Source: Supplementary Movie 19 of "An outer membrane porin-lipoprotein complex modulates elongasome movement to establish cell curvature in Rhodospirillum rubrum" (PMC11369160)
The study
The authors ask how this normally curved bacterium gets its shape. They study PapS, an abundant lipoprotein of the outer membrane with a peptidoglycan-binding domain, and the elongasome, the moving protein complex that inserts new cell wall during elongation.

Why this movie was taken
It is part of the time-lapse analysis of the elongasome, with wild-type cells filmed for comparison in other movies. Here the cells lack the papS gene (ΔpapS) and produce RodZ, a membrane protein of the elongasome, fused to the green fluorescent protein mNeonGreen (most likely strain SP162). The fluorescence is shown in cyan on black; white lines appear to be the cell outlines. It is a single panel with several cells. The printed clock runs from 0 to 30 min; about 16 distinct images suggest one every 2 min, but this is not confirmed. The full caption was not available, so the length of the scale bar and the imaging mode are unsure.

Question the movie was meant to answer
Without PapS, where in the cell is the RodZ signal found, and does its distribution change over time?

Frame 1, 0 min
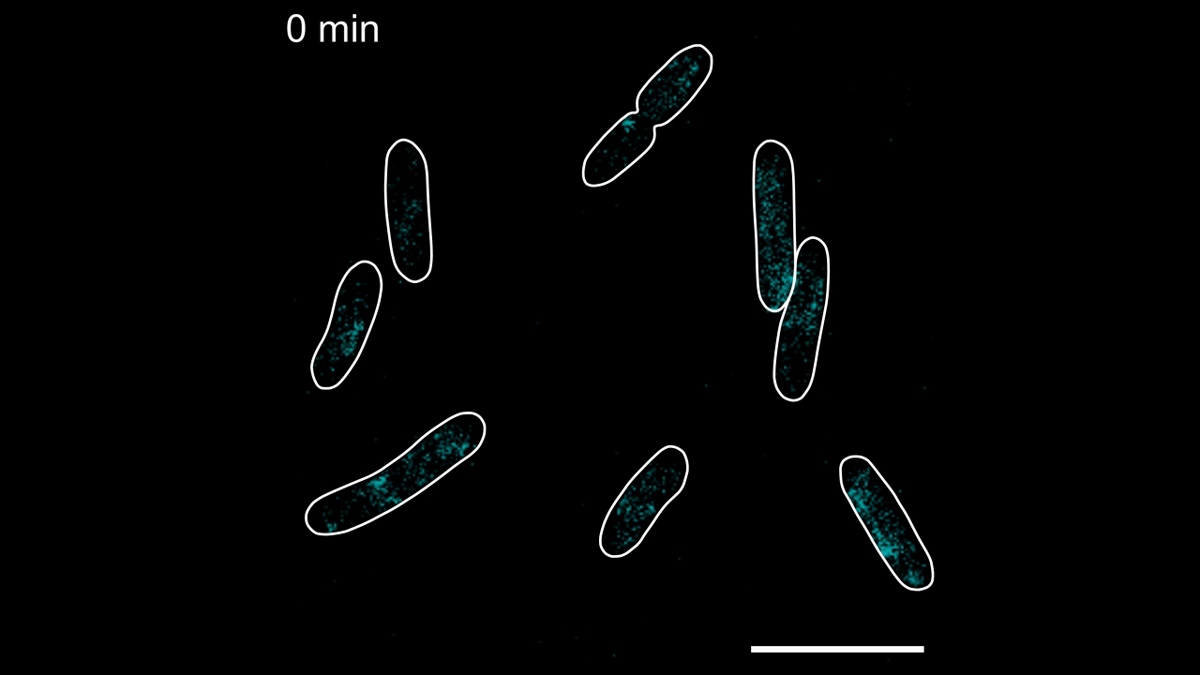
*Rhodospirillum rubrum* is normally a curved Gram-negative rod, and its shape depends on where new wall is added. In well-studied rod-shaped bacteria, RodZ spans the inner membrane and couples cytoplasmic MreB filaments to the periplasmic enzymes that polymerise and crosslink peptidoglycan. A bend arises and persists if this elongasome inserts more wall along one flank, making that side the longer outer curve. PapS sits across the periplasm, anchored in the outer membrane and able to bind peptidoglycan, so it could restrain where the elongasome works. Deleting papS and following RodZ-mNeonGreen tests whether that spatial bias survives.

At the start, the cells are mostly straight or only slightly bent, consistent with lost curvature. RodZ is spread along the cell bodies and across much of their width, with many poles sparse. It is uneven rather than uniform: the long cell has a patch near its middle, one cell has more signal along one flank, and one half of the dividing cell has a focus beside the constriction, possibly reflecting wall synthesis before or during division. RodZ shows no shared preference for one side across the eight outlines. A single frame cannot tell whether these patches are stable or transient, and the speckle partly reflects sparse signal.

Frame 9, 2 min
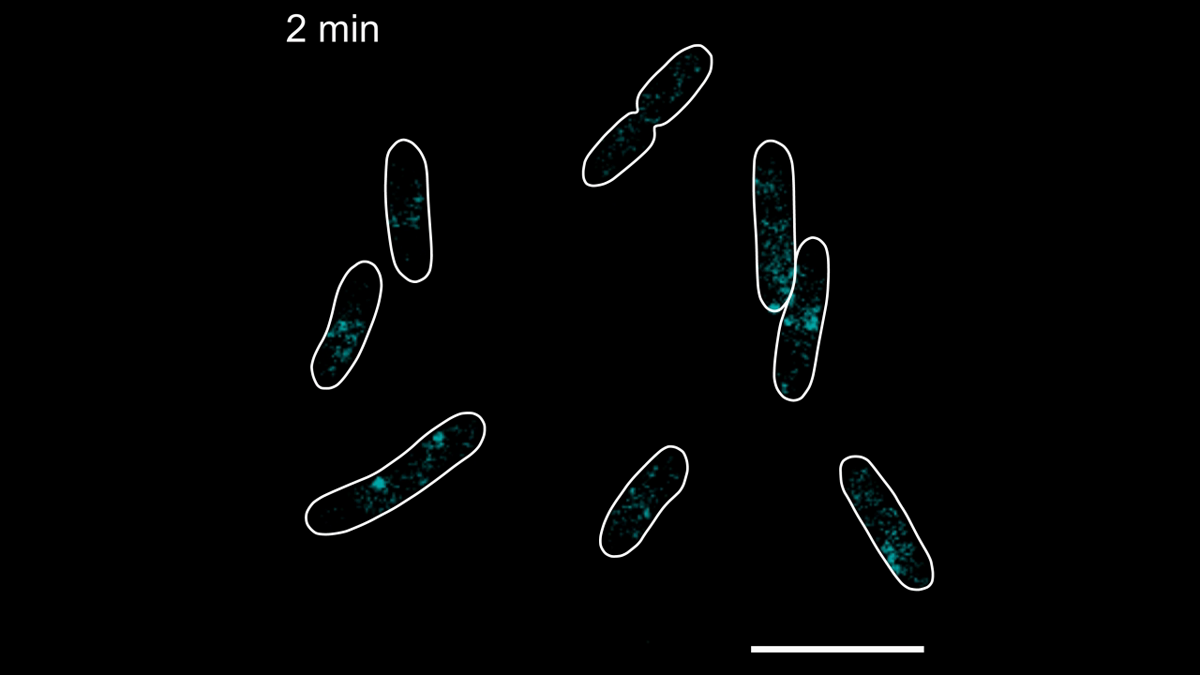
RodZ is redistributing within minutes in some places while holding position in others. The focus beside the dividing cell's constriction has dispersed, so RodZ enrichment there was transient, although wall synthesis at the septum could continue through division proteins that are not labelled here. In the long cell, by contrast, the patch near its middle persists as a compact focus on the inner side of its gentle bend. It lies somewhat off centre, about 40% of the cell's length from the nearer pole. A second focus now stands out toward the other end. One of the touching cells gains two clusters on opposite sides of its mid-region. The cell with the flank-biased signal loses part of that bias, keeping mainly a patch near one end.

RodZ probably exchanges between loosely spread molecules and elongasome clusters. In *E. coli*, elongasome assemblies move around the circumference at about 10–40 nm/s (PMC7089770), fast enough to change sides between images. Without PapS, no shared side emerges, but the sparse signal makes small foci uncertain. The unchanged outlines cannot reveal growth.

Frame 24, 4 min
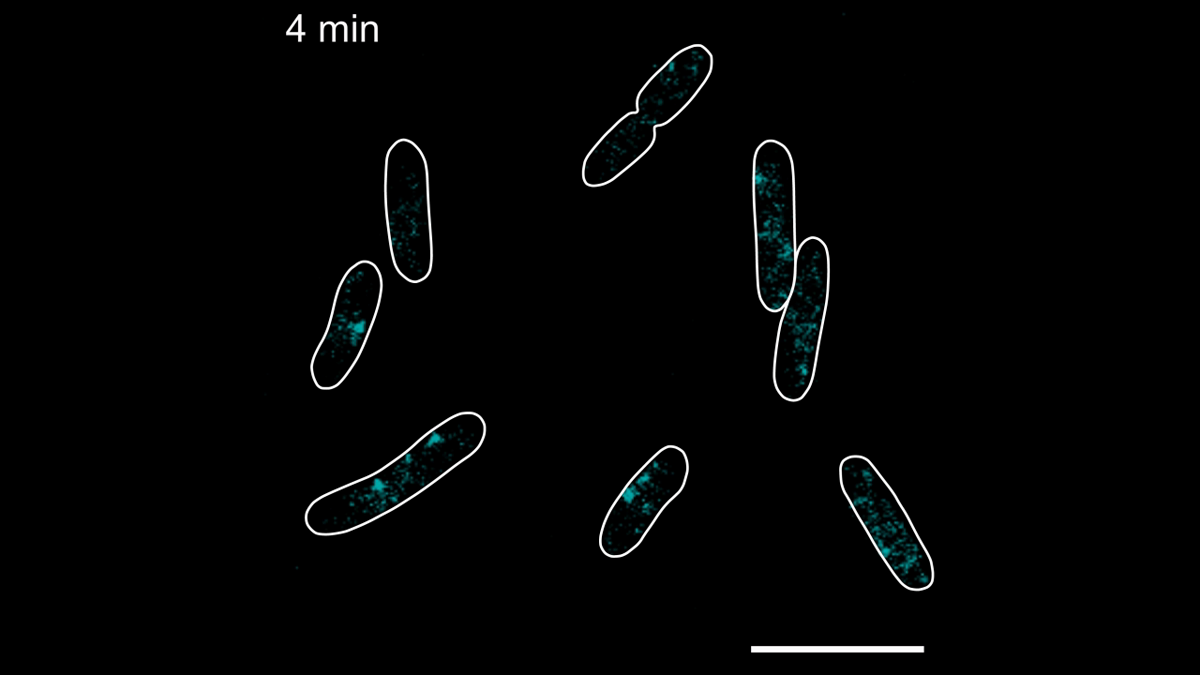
RodZ clusters are turning over quickly in most cells, while the long cell keeps its foci in place. In the touching pair, the lower cell has lost its two opposing mid-region clusters, leaving spread signal and a small focus nearer its free end. A short cell that was only speckled now has strong clusters along its outer flank. In the bent cell beside the faintest one, RodZ enrichment has shifted from the inner half toward the outer flank at about the same level along its length. This could be one assembly travelling around the circumference, or one dispersing as another forms; 2 min sampling cannot separate these.

The long cell's off-centre and near-end foci both remain on the inner side, perhaps because its assemblies are stalled or the same sites keep recruiting RodZ. With outer enrichment in two cells and inner in another, clusters can form on either side without PapS, though whether any side is favoured over time remains open.

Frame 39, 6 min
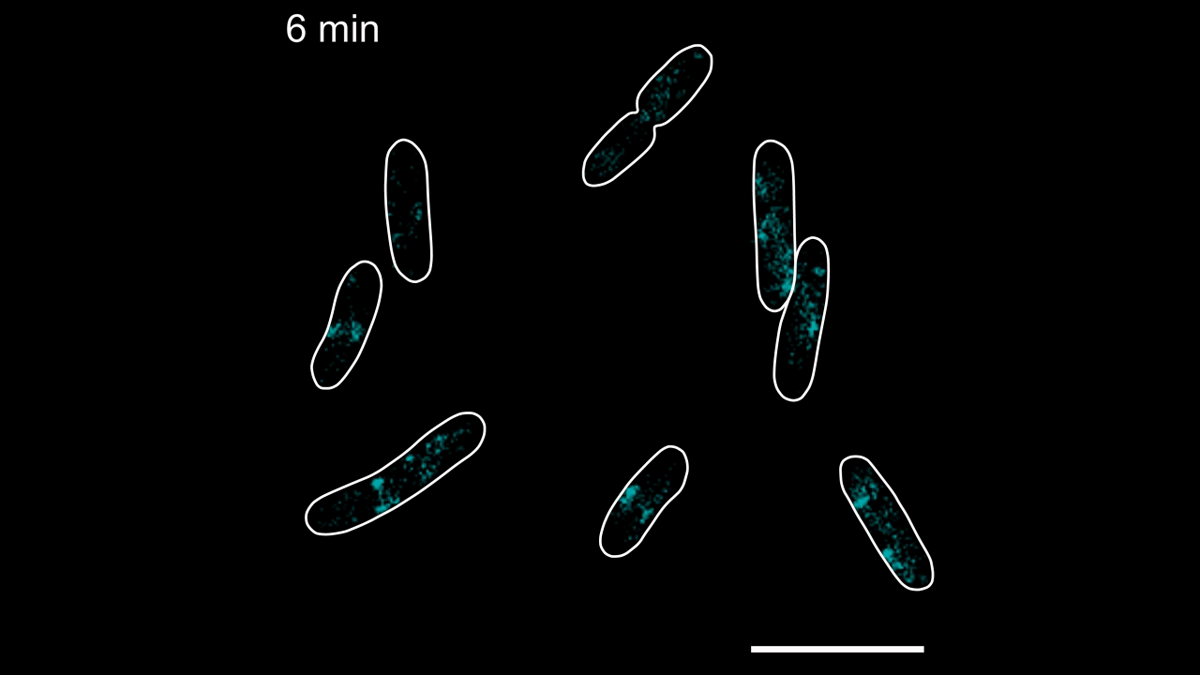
RodZ now occupies both flanks at the same level along the body in three cells, so elongasome clusters probably belong to a band around the circumference. In the bent cell beside the faintest one, an inner cluster reappears while the outer one remains, which weakens the idea of a single travelling assembly. The long cell adds a patch opposite its persistent off-centre focus, and the short cell's outer focus, still the stronger, now faces an inner cluster. In *E. coli*, MreB and RodZ gather at the division site with FtsZ (PMC6946637), so the bands at the middle of the bent and short cells may mark future division sites, but no constriction is visible here.

Elsewhere, clusters keep turning over. The long cell's near-end focus has dispersed, so of its two sites only the off-centre one has lasted. The lower touching cell loses its free-end focus and gains one on a flank near mid-cell. The straight cell near the short one has two foci on the same flank, so one-sided enrichment can still occur without PapS.

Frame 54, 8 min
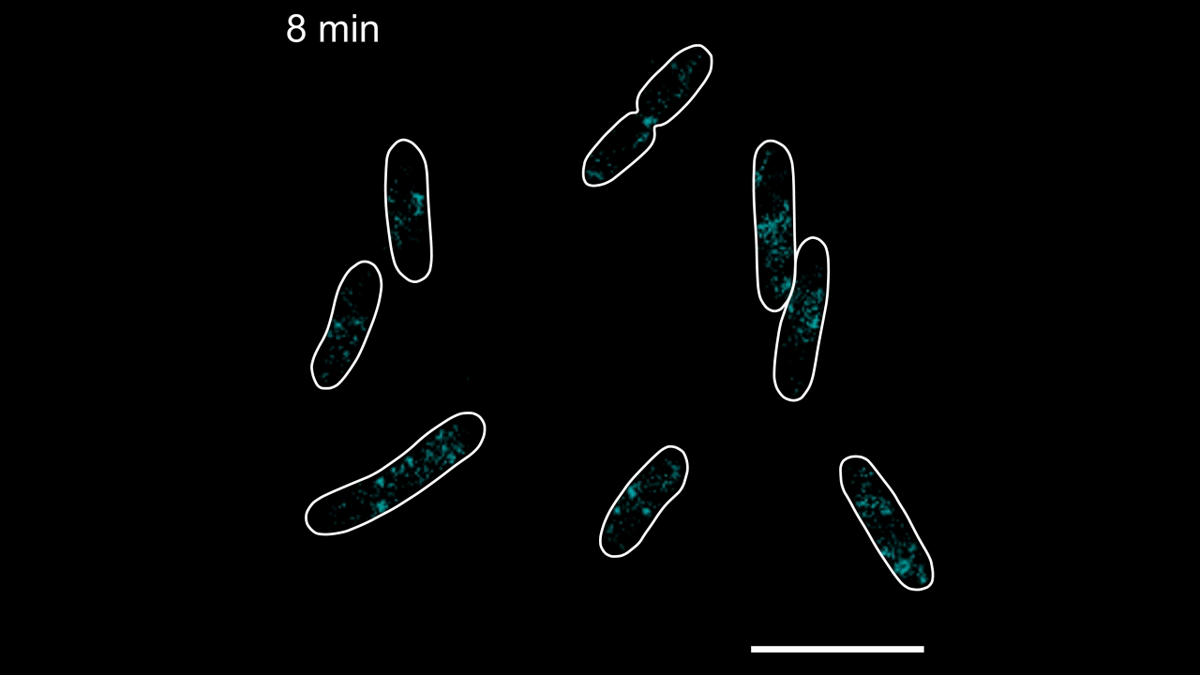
RodZ's compact one-sided clusters are giving way to spread or two-sided patterns, so individual clusters look short-lived without PapS. The straight cell near the short one has lost its two same-flank foci: one has loosened into a patch across the width, and the other has spread toward the nearby pole. Most of its signal nevertheless still lies toward the flank that was enriched at the start, so the bias has weakened rather than gone. In the lower touching cell, RodZ now fills a broad zone around its flank focus, while the free end stays sparse. The faintest cell gains a cluster on one flank, so local asymmetry still arises.

Bands seem steadier than the clusters within them. The long cell keeps both sides of its off-centre band, though the inner focus has weakened to about the level of the outer one. The short cell's facing foci have shrunk but remain, and the bent cell's band has thinned. Assemblies probably exchange RodZ around a preferred zone.

In the dividing cell, a focus reappears, now within the constriction, suggesting intermittent recruitment there; whether it supports septal synthesis is unknown.

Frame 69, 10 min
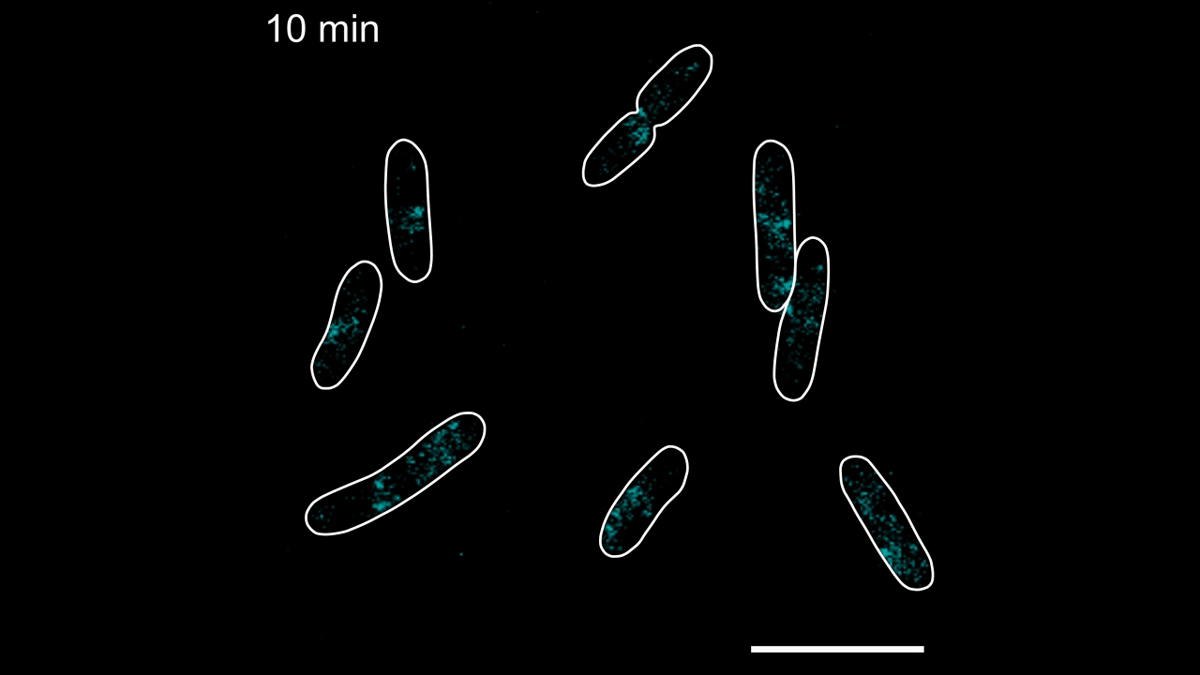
RodZ is tightening into bands near the middle of several cells, which supports the idea that the preferred zone outlasts its individual clusters. In the faintest cell, the one-flank cluster now joins a band across the width, and the upper touching cell's broad mid-region zone has narrowed to a similar belt. The long cell's two facing foci remain in its off-centre zone, with signal now bridging them. These bands may concentrate wall synthesis before division, but none of these three cells has begun to constrict.

Flank bias still comes and goes. The short cell has lost its inner focus and is again enriched along the outer flank, as at 4 min, while the bent cell strengthens its inner cluster. Bias can therefore recur on the same flank within a cell, without a side shared between cells.

In the dividing cell, RodZ has mostly shifted from the constriction into one daughter beside it. This asymmetric recruitment could support the last septal growth or building of the new pole.

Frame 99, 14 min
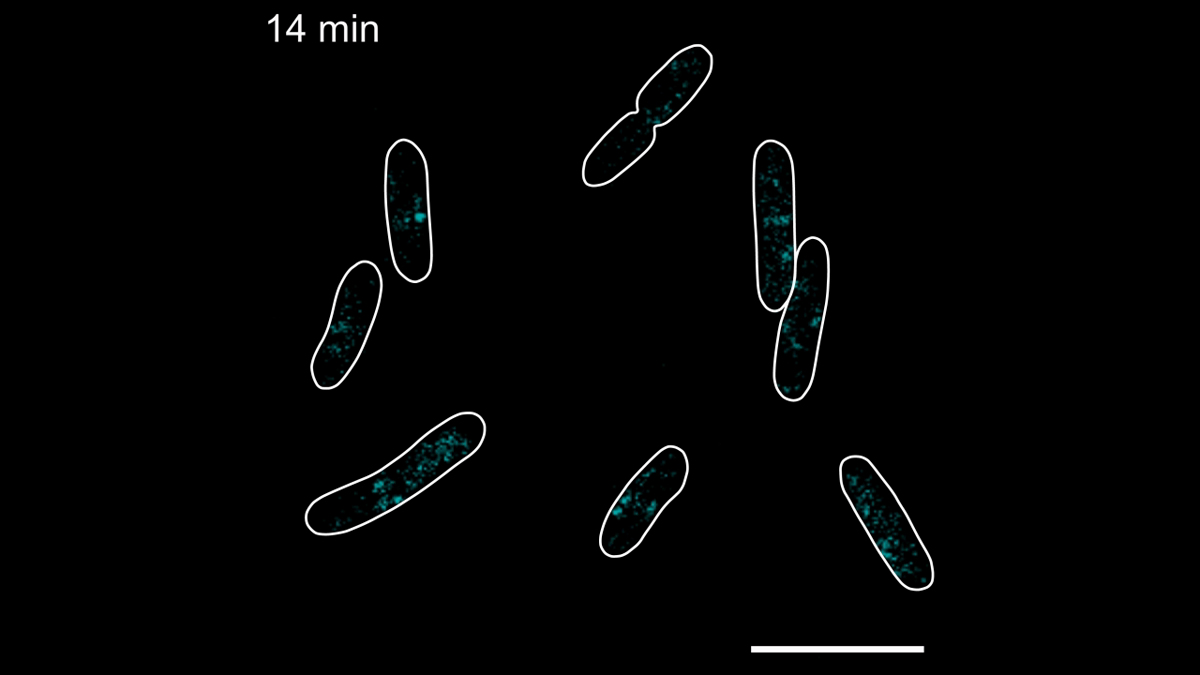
RodZ keeps its mid-cell zones while the clusters within them continue to turn over. The upper touching cell holds its belt throughout, now thinner. Its cluster at the contacting end strengthens, then disperses by 14 min, when a smaller focus appears on the same flank closer to mid-cell. Since MreB assemblies in other rods travel mainly around the circumference, separate disassembly and assembly is likelier than sliding along the cell.

The faintest cell's band has thinned to one compact focus on the flank already enriched at 10 min, so a local asymmetry can outlast several minutes without PapS. The short cell, by contrast, regains an inner cluster first and then carries foci on both flanks, while the bent cell's inner cluster disperses.

In the dividing cell, RodZ leaves the previously enriched daughter, which is now nearly empty, and remains in the constriction and its sister. This weakens my suggestion of sustained pole building in one daughter.

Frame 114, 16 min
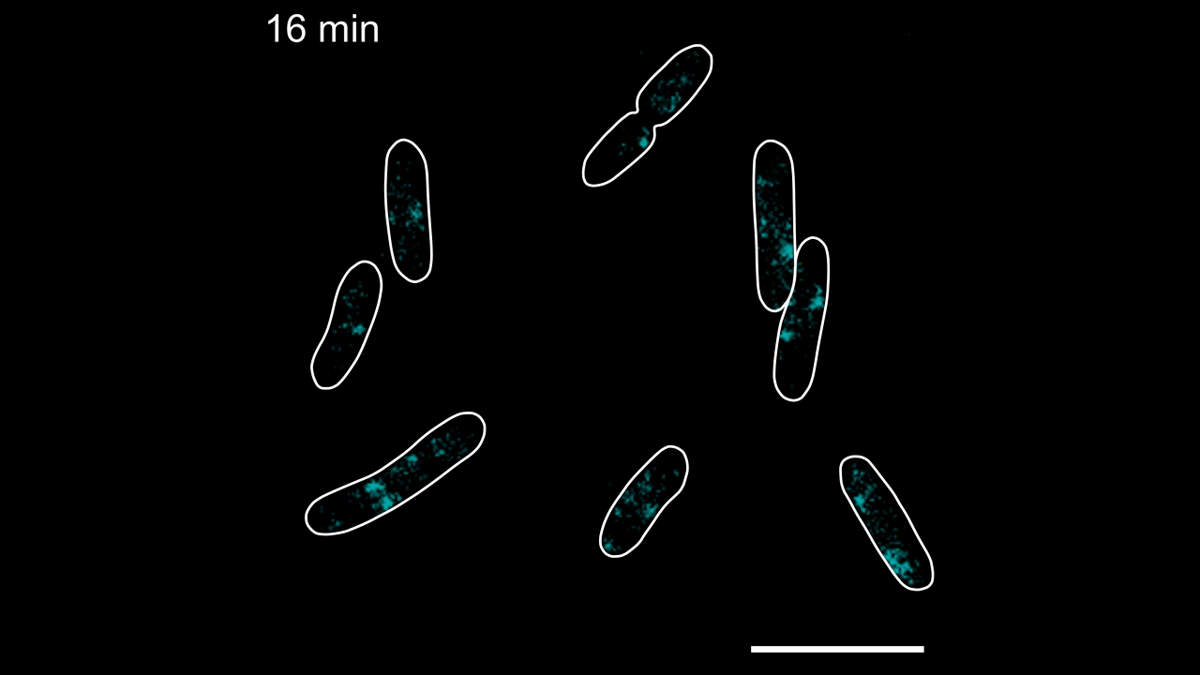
RodZ is gathering back into compact clusters in several cells, but no shared flank emerges. The lower touching cell now carries strong foci on opposite flanks, staggered along its length, while its free end empties. They are probably separate assemblies, since they do not lie at one level as a ring would. The bent cell regains outer-flank enrichment, the short cell's outer foci loosen while its inner one persists, and the straight cell strengthens two patches along one flank, much as at 6 min. That is the flank it has leaned toward since the start.

The long cell's off-centre band intensifies on both sides as signal thins toward one end, fitting repeated recruitment to a preferred site. The upper touching cell's belt, however, disperses and its contact-side cluster strengthens, so not every band is equally durable.

In the dividing cell, RodZ leaves the constriction and a focus forms beside it in the daughter that was nearly empty, with a looser patch in the sister. Recruitment there is intermittent, and its role in pole building remains open.

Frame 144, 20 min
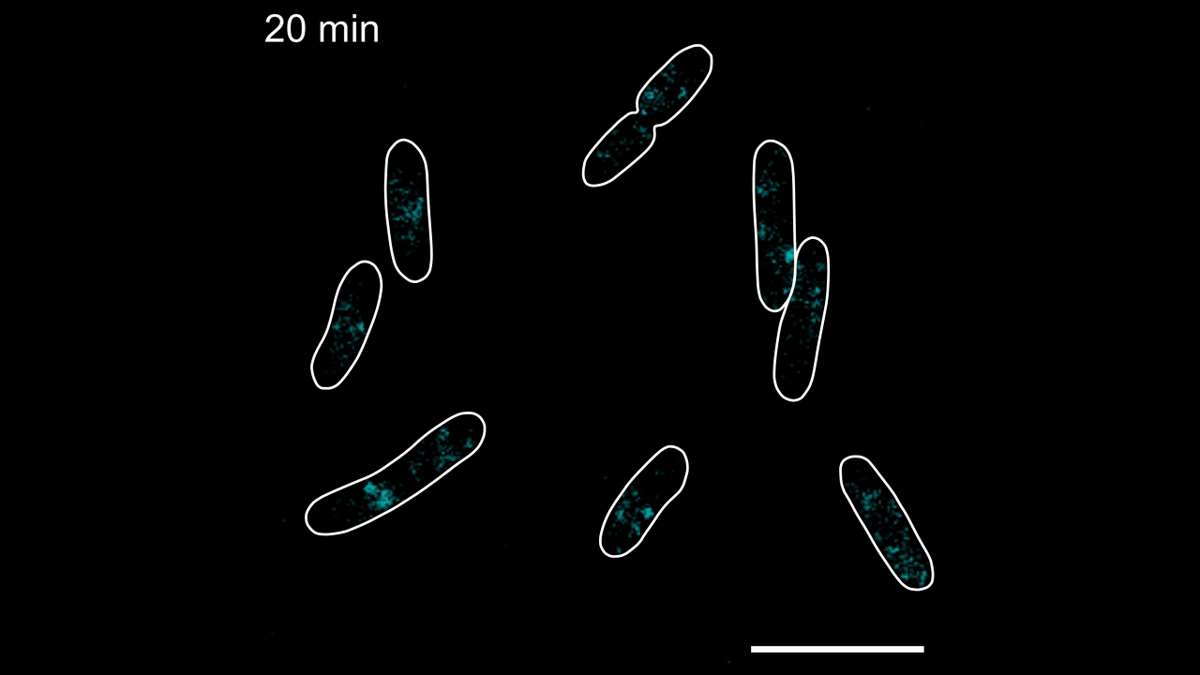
RodZ is loosening from several compact sites while a few keep recruiting it. The lower touching cell loses its staggered foci one after the other: one is gone by 18 min, while the other shifts slightly before spreading by 20 min. This fits local disassembly better than both assemblies moving together. The straight cell's same-flank patches also spread along its body, leaving its flank bias at its weakest so far.

The short cell's inner focus persists and sharpens, with looser signal opposite. Across the whole cell the two flanks are nearly balanced, so without PapS a focus can last at one site for several minutes without making RodZ one-sided. The bent cell's outer focus, by contrast, weakens and then partly returns.

The long cell's band compacts across its width, while a second focus appears at 18 min and disperses. Because the band lies off centre, it is a weaker candidate for a future division site than the bands at the middle of other cells.

In the dividing cell, RodZ enrichment beside the constriction passes from one daughter to the other, further evidence against sustained one-sided pole building.

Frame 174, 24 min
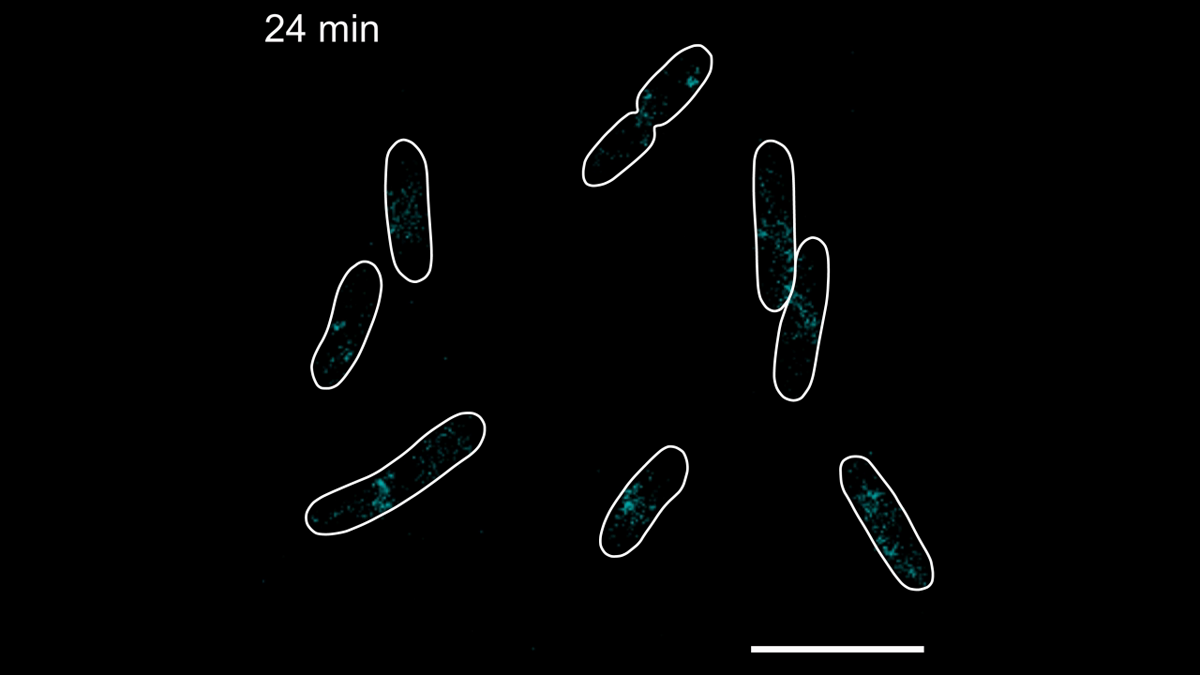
RodZ is changing sides in two gently bent cells, but in opposite directions, the clearest sign yet that curvature does not dictate its flank without PapS. The short cell's long-lived inner focus gives way to an outer cluster, with both sides enriched at 22 min. The bent cell loses its outer focus and gains an inner one by 22 min, which is compact by 24 min, when a second patch lies nearer one end toward the outer side. Overlap in the short cell favours one assembly dispersing while another forms, though circumferential movement remains possible.

The long cell's band narrows into a strip across its width. Extra foci, including one near a pole, appear at 22 min and are gone by 24 min, so only the band site keeps recruiting RodZ.

In the upper touching cell, several clusters line the contact-side flank at 22 min, then loosen into a broad mid-region zone, so contact does not hold individual clusters. Signal beside the neighbour still leans to that flank, as it has throughout.

The dividing cell regains signal through its constriction, plus a focus near one daughter's far pole, so recruitment is not confined to the septum.

